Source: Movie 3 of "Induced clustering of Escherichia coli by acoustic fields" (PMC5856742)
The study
The authors put suspensions of swimming E. coli in a sealed chamber between two parallel plates and apply an ultrasonic standing wave (2.1 MHz, 20 Vpp) that pushes cells towards a levitation (nodal) plane about 185 µm from the plates. They film the bacteria with the field on or off.

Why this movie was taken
It is one of the recordings in which cells already held by the field are filmed as the field is switched off. The strain is RP437 (wild type for chemotaxis) carrying pZA3R-YFP, in a motility buffer that keeps cells swimming without dividing. Bacteria are bright on a dark background; the paper does not say outright whether this signal is YFP fluorescence. Single top view through the transparent reflector, focused near the nodal plane; cells at other depths are out of focus. An on-screen label marks the field as on at the start. Recorded at 30 frames per second; no clock is printed and playback speed is not stated. Scale bar 100 µm.

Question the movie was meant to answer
What happens to the distribution of the bacteria, if anything, when the acoustic field is turned off?

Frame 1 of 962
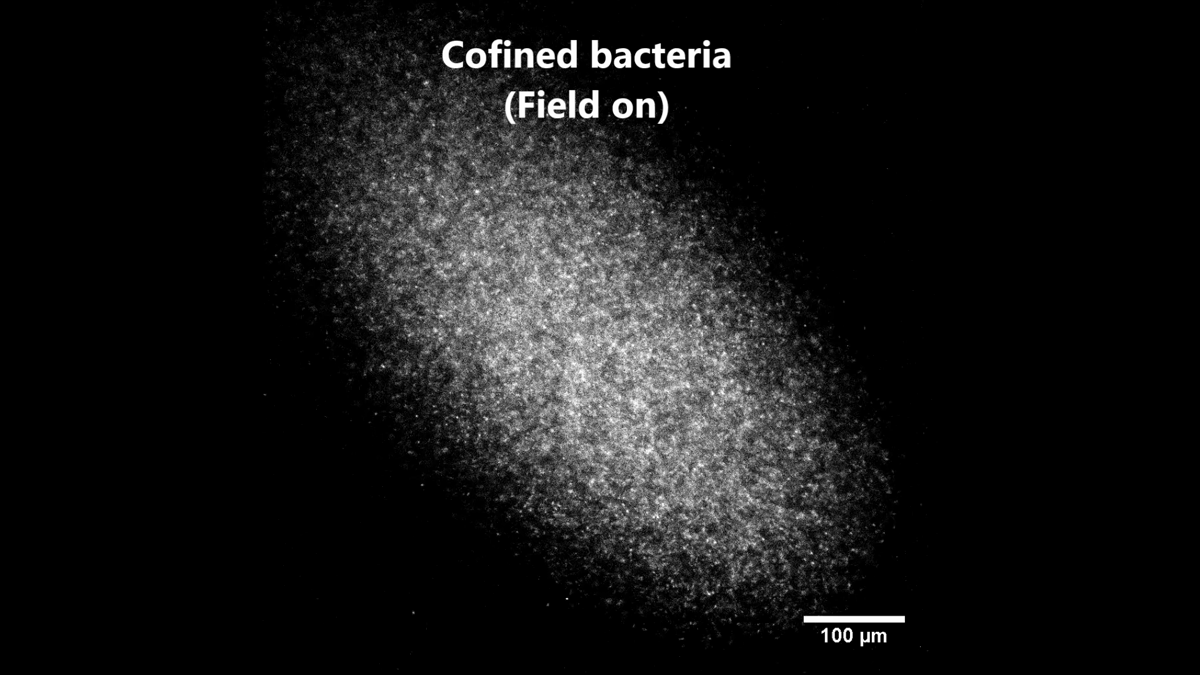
The swimming E. coli are being held together by an outside force that works against their own motility. Each cell is a rod about 2 µm long, driven by a bundle of rotary flagella. In RP437, chemoreceptors signal through CheY-P to the motors, setting how often runs are broken by reorienting tumbles. In other work, such cells swim at roughly 20 µm/s with runs of about a second, so an unconfined population spreads like a diffusing gas. Because cells are denser and stiffer than the buffer, the standing wave pushes them towards the nodal plane. Weaker in-plane forces, probably from lateral variation in the field, would gather them within it.

With the field on, the population forms an elongated cloud roughly 800 µm by 400 µm, densest in the middle and thinning to almost empty fluid, where only isolated cells appear. The grainy, overlapping signal and gradual edge suggest a crowd of cells rather than a compact aggregate, as expected if swimming keeps opposing the trap. One frame cannot show motion, however, and cells above or below focus add to the haze.

Switching the field off tests whether the cells remain motile and whether the gathering depends on the force: live swimmers should disperse within seconds, whereas adherent or immobilised cells should largely stay put.

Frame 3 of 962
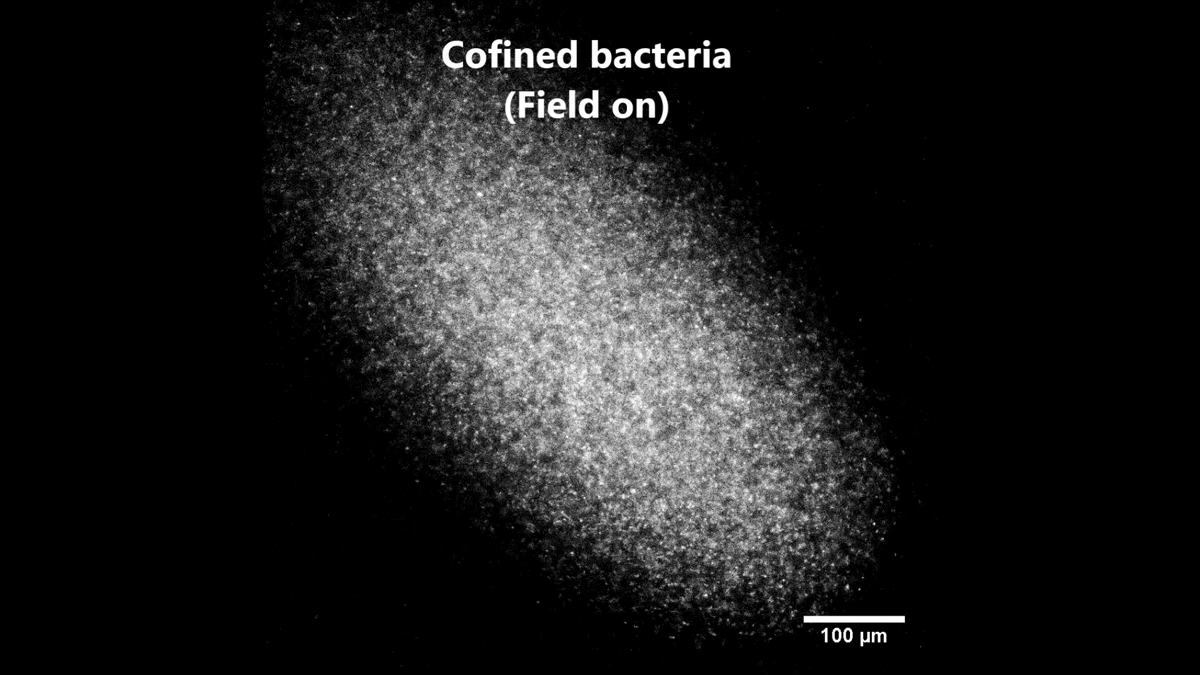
The fluid appears to carry the cells around inside the trap while the population as a whole stays put. With the field still on, the cloud keeps its elongated outline, dense middle and thin margin, yet its fine grain has already shifted and only partly matches between the two frames. The shift has a direction: the core moves along the long axis at roughly 15–30 µm/s at real-time playback, while the thin fringe of at least one flank moves the opposite way at about 60–90 µm/s. That fringe speed is beyond typical E. coli swimming, so something other than flagella must drive it, probably a flow generated by the sound field, with each cell running and tumbling on top of it. This supports a crowd of separate, mobile cells rather than a stuck aggregate.

The whole cloud also looks about a fifth brighter than in the first frame. Cells can move only a few micrometres in this time, so that step is a recording effect and not further gathering. No dispersal is visible yet.

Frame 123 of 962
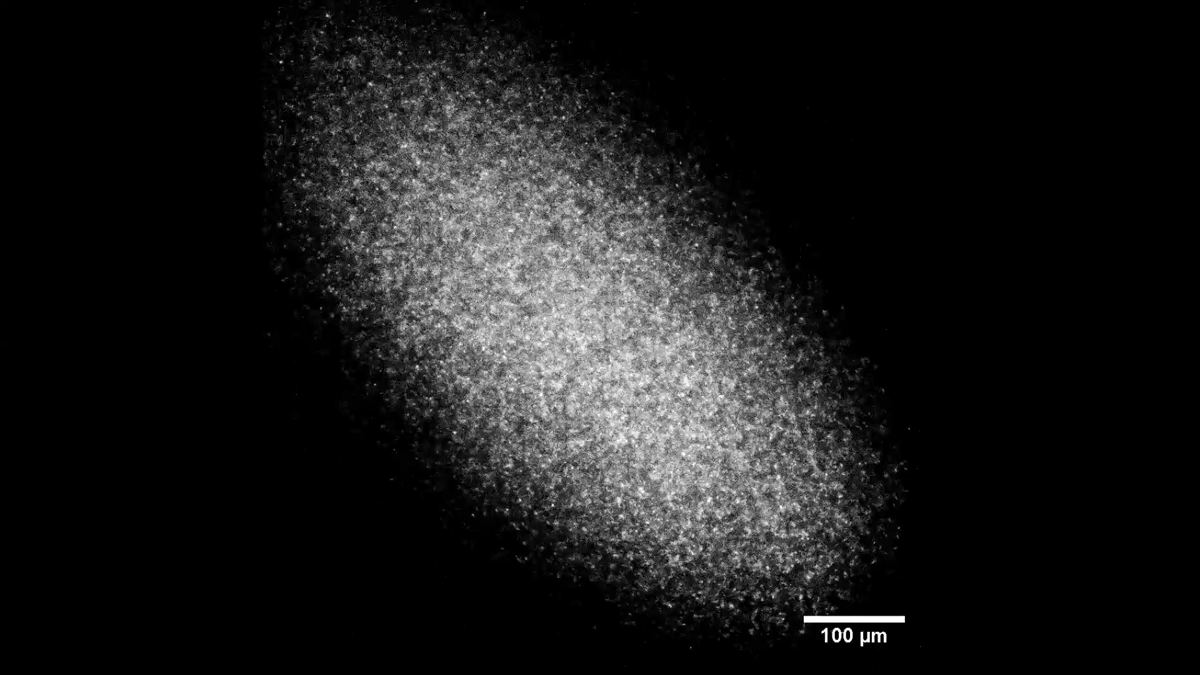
The population is holding a dynamic steady state, but its cells are circulating rather than only wandering. Throughout this interval cells stream along the core in one direction at about 15–35 µm/s and return along both flanks in the other, reaching about 50 µm/s well inside the margin and 80–100 µm/s in the thin fringe (assuming real-time playback). Two mirror-image loops therefore turn inside the elongated cloud. The return speed is several times that of a typical swimming E. coli, so the loops are probably a fluid flow driven by the sound field, carrying swimmers with it.

The outline, dense middle and thin margin stay the same size, and the surrounding fluid stays nearly empty. Outward escape by swimming and by the flow must therefore be balanced by inward acoustic force. The flow also mixes the crowd, which helps explain why the fine grain is replaced within a fraction of a second although no cell needs to leave.

The field-on label disappears partway through, but the circulation continues unchanged to this frame. The trap is therefore most probably still acting, and release has not yet happened.

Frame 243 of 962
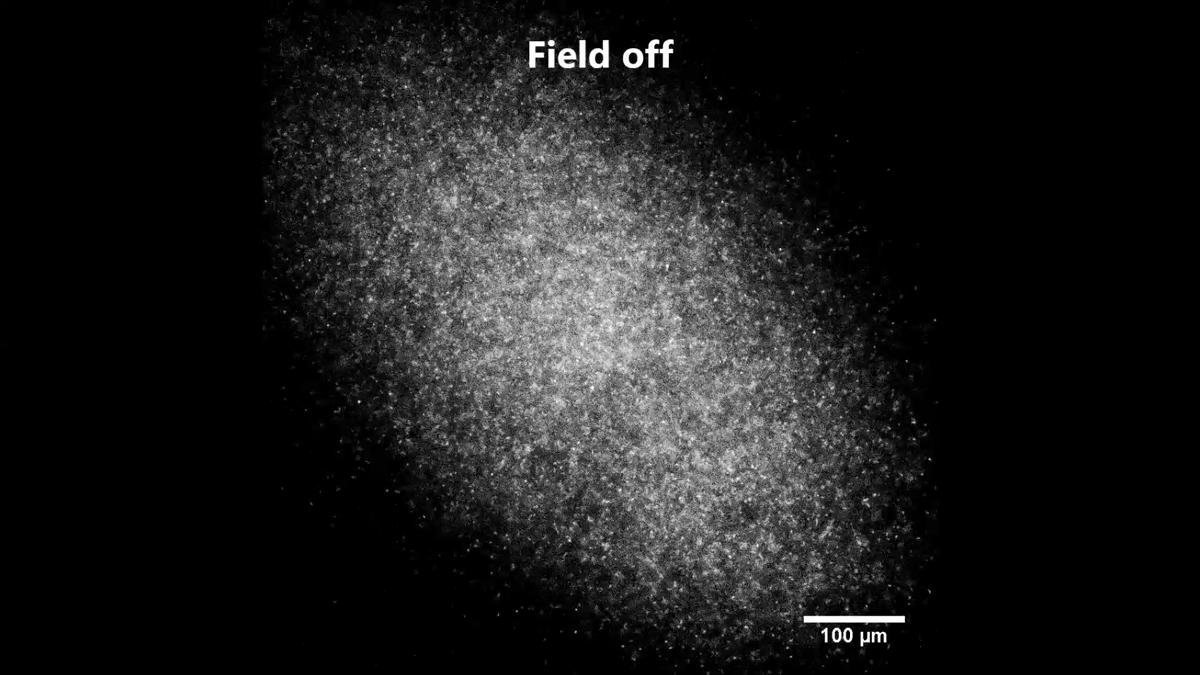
With the field off, the circulation dies and the trapped cells swim away. The field-off label appears within about 8 frames of the last note, and within roughly half a second the loops along core and flanks have nearly stopped. The cells then move outward across both long flanks, at first by up to 20–35 µm/s, as expected of swimmers freed from an inward force. In other work, self-propelled particles held in an acoustic trap also burst outward on release (PMC4792924).

By this frame the margin has advanced by about 45 µm on one flank and 30 µm on the other, and isolated cells lie beyond it. Brownian motion would move a cell only 1–2 µm in this time. A bulk current could explain the small difference between flanks, but not widening on both. The core drops slightly at once, pauses, then fades steadily. The total signal in view does not fall, so the early dimming is mainly sideways dilution.

Denser and sparser patches appear in the core, strongest about 1.2 s after release, then smooth out. At their peak they have twice the contrast seen under the field and persist for over half a second, so they are not chance overlap. Collective swimming in the dense crowd or decaying flow could make them; dense E. coli suspensions do form swirls and jets in other work (PMC6877613).

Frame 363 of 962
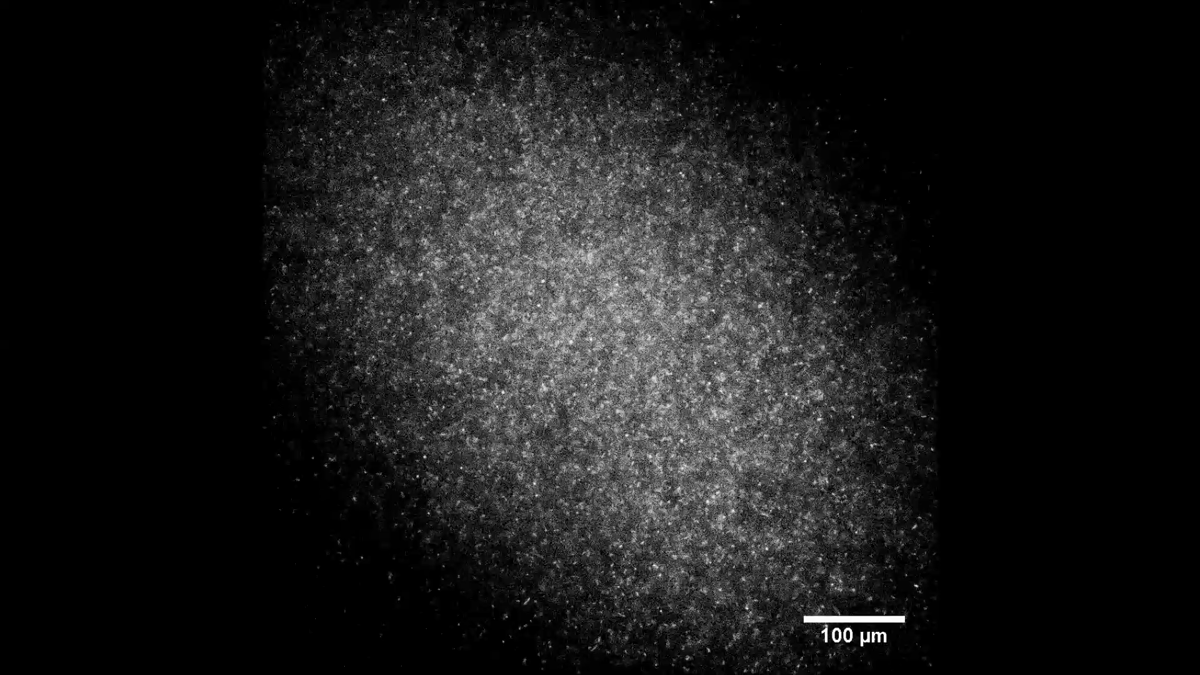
The released cells keep spreading, and nothing draws them back. Through this interval the dense core fades gradually into a more even haze, both long flanks soften, and more isolated cells appear in the formerly empty fluid beyond them. The field-off label disappears late on, but the crowd does not tighten and the circulation does not return, so the trap is presumably still off.

The core has lost about a third of its peak since release, and the short axis has widened by nearly the same factor (about 1.4) while the total signal in view is almost unchanged. Sideways dilution is therefore enough to explain the dimming so far. Cells that swim up or down leave focus, but their light still adds to the haze, so vertical escape may be happening without showing.

The widening corresponds to about 90 µm of spread along the short axis 8 s after release at real-time playback, or an effective diffusivity near 500 µm²/s. That is more than 20 µm/s swimmers with one-second runs would give, but fast E. coli tracked elsewhere average 40 µm/s with 0.6 s runs (PMC4659942). The earlier patches have faded, as expected of separate cells that keep mixing rather than bound clumps.

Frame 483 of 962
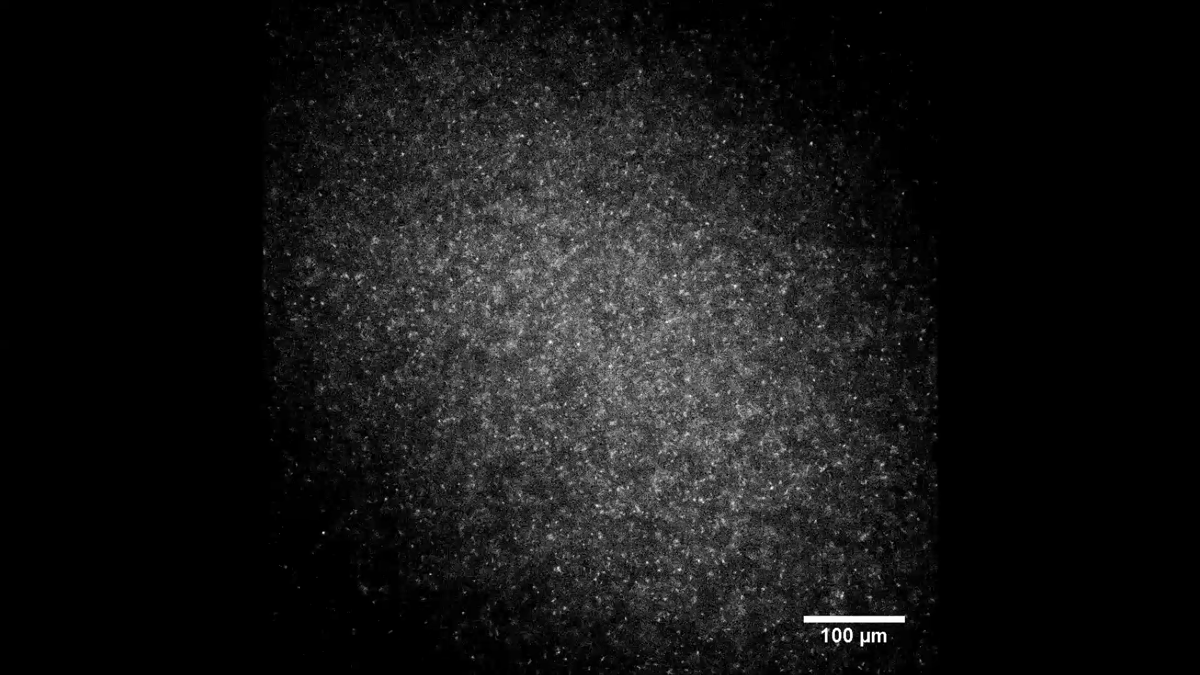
The released cells keep mixing outward, and the crowd is losing the shape the trap gave it. The core loses about a fifth of its brightness with no sharp step, while the two long flanks soften further, so the cloud looks less elongated. Random swimming would do this without any preferred direction: net flux is largest where density falls most steeply, across the short axis, so that contrast is erased first. Part of the long axis lies outside the view, which exaggerates the rounding.

The widening is gentler than just after release, as expected when diffusive spread grows with the square root of time. About 12 s after release at real-time playback, the short-axis spread is near 110 µm, against about 90 µm at the last note. The core now fades faster than this widening alone predicts, and the total signal in view begins to fall, so cells are also being lost along the cropped long axis or from the focal layer. If they spread vertically at the same rate, about nine in ten would still be short of the plates, 185 µm away. Sharp cells remain throughout the haze, so the nodal plane is being diluted rather than emptied. No lasting dense patches re-form, giving no sign of chemotactic regrouping or clumping.

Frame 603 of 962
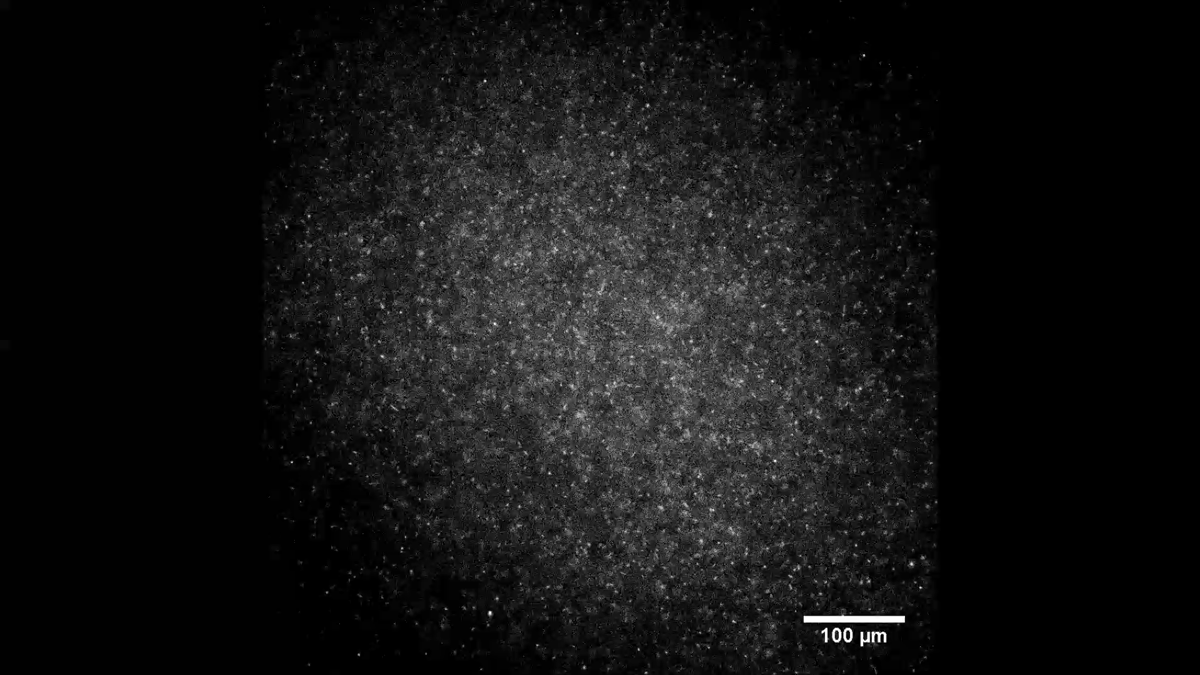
The released cells are still wandering apart, and the population is slowly losing its memory of the trap. The core loses about another fifth of its brightness while single cells become easier to pick out from the haze. More isolated swimmers now occupy the once nearly empty fluid beyond both long flanks, and the remaining crowd looks rounder. Small denser patches last well under a second and do not grow, as expected from chance overlap of independent cells.

About 16 s after release at real-time playback, the short-axis spread is near 120 µm, so a broad dense centre should survive even with every cell motile. Sharp cells that can be followed cover roughly 15 µm/s in the plane, a normal E. coli swimming speed, which supports both continuing motility and playback close to real time.

Individual sharp cells stay as bright as before while the haze weakens, so bleaching alone is unlikely to explain the fading. Sideways dilution no longer accounts for all of it. The rest probably comes from cells leaving the view along the old long axis and from vertical spread, because the darkest levels are displayed as black and thin, defocused haze can drop out of sight.

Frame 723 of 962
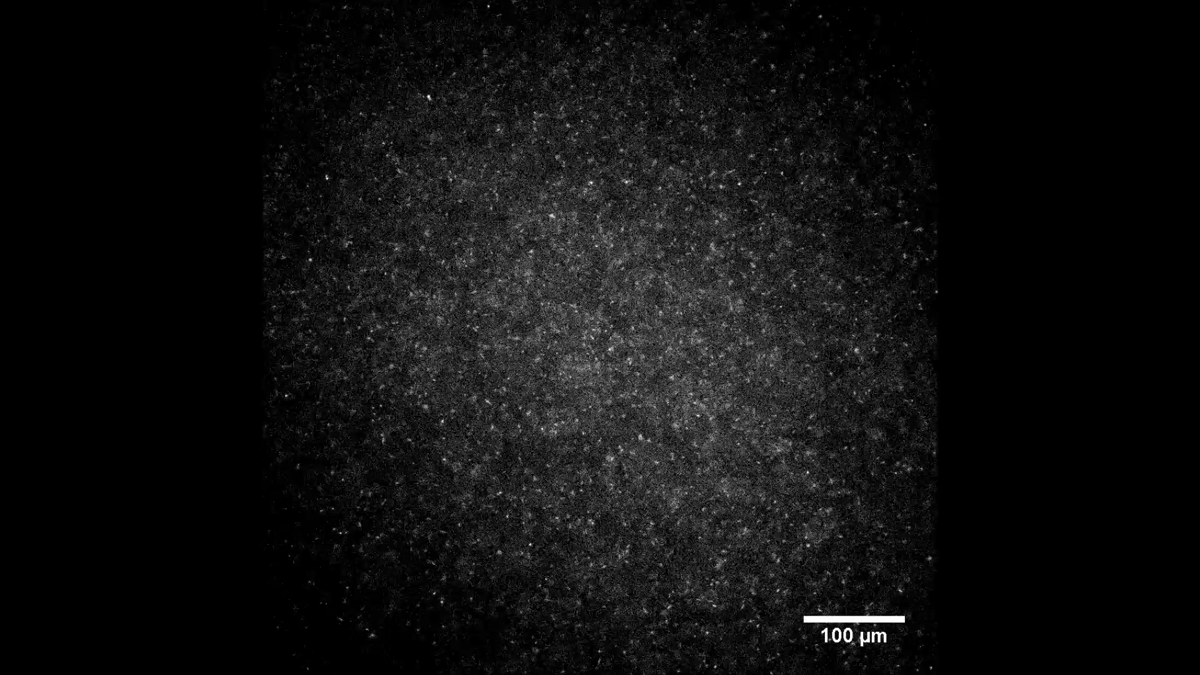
The released cells keep thinning out, now about 20 s after release at real-time playback, and the population is approaching a shallow, rounder haze. The core fades by nearly a fifth over the interval with no step, and its contrast with the surroundings shrinks, while scattered cells persist in the outer fluid. Short-axis spread is by now about 130 µm. That is still small beside the original cloud, so a weak central excess remains without any force holding it.

Sharp cells become about a tenth fewer in the core, but those that remain are as bright as before. Dilution lowers their number without dimming each one, so this is what continued swimming apart predicts, and it argues against bleaching or focus drift as the main cause of the fading. Cells lost from the plane could have gone sideways or vertically; a single focal plane cannot separate these. No denser patch lasts or grows, so there is still no sign of regrouping.

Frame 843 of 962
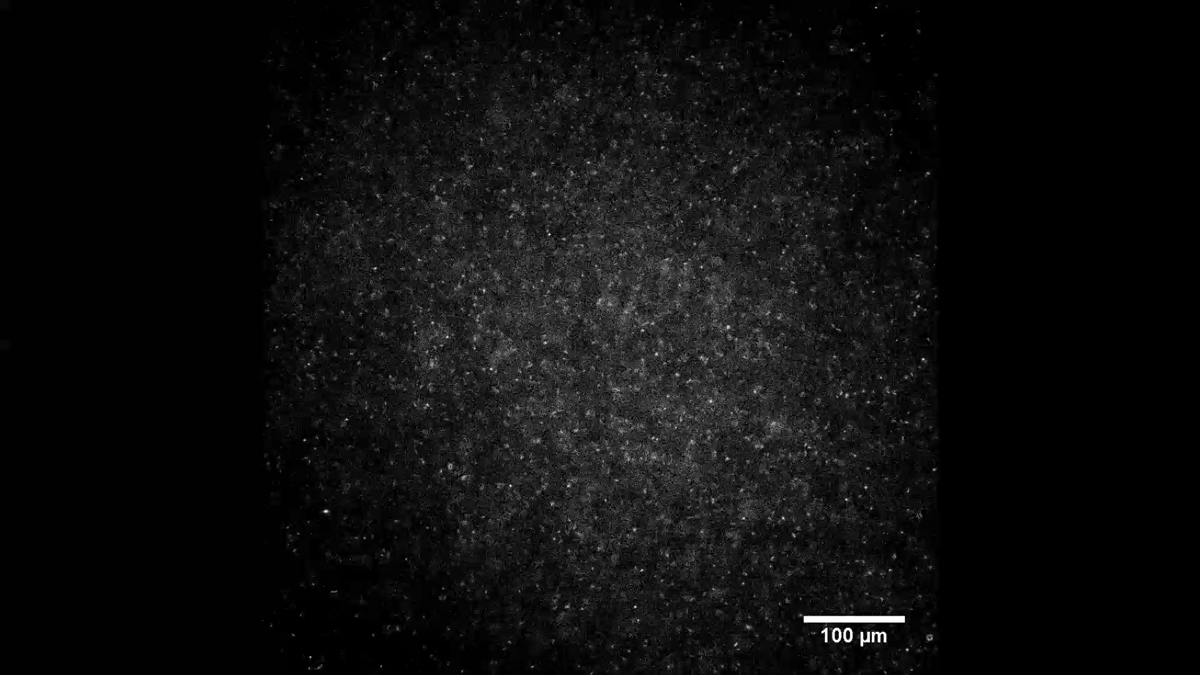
The released swimmers continue to disperse, and the population still keeps a faint trace of the trap. The core fades by nearly another fifth and shows weak patches that shift within a second, while scattered cells persist around it. The haze is still roughly 1.2 times longer along the old long axis, so the elongation is blurred rather than erased.

The widening itself has slowed. By about 24 s at real-time playback the short-axis spread is near 140 µm, less than 10 µm more than at the last note, as random swimming predicts. Slower widening alone would dim the centre only slightly, so most of this interval's fading must come from cells leaving the view or the visible layer. If the cells spread vertically at the same rate, something like a fifth could have reached the plates by now, where swimming E. coli tend to linger, but this view cannot show them.

Crisp bright cells remain throughout the haze and keep moving, so neither stopping nor bleaching explains the decline. Nothing suggests regrouping.

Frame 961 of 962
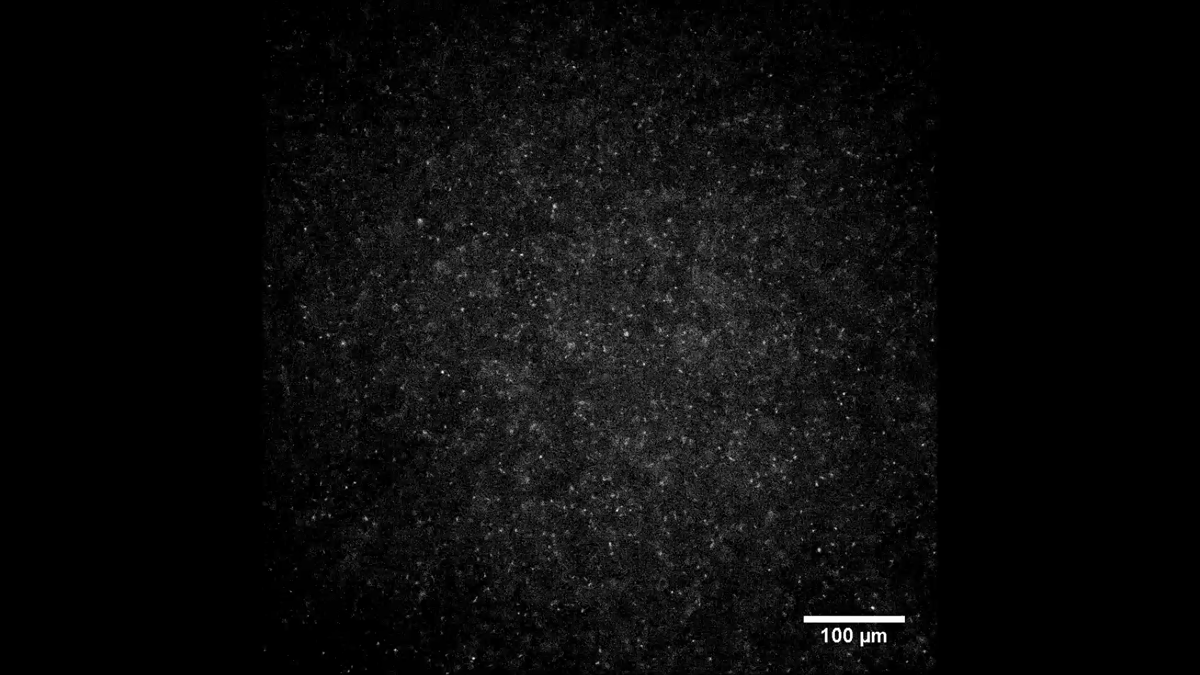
The released cells are still diluting their own crowd to the end of the recording. The core fades by about another fifth with no step, its weak patches dissolve within a second, and single crisp cells keep swimming through at roughly 13–16 µm/s in the plane, so the population remains active. The outline is now almost round in this view, although the long axis is cropped.

About 28 s after release at real-time playback, short-axis spread is near 150 µm, an effective diffusivity of about 400 µm²/s. Evening out a cloud hundreds of micrometres wide at that rate would take minutes, so the faint central excess does not require a residual force or attraction between cells.

Overall, the gathering lasted only while the field opposed swimming, and its loss was dispersal of separate cells rather than break-up of an aggregate. Without immotile cells in this recording, motility as the driver is inferred from the speed and two-sidedness of the spread and from the swimming of single cells after release.

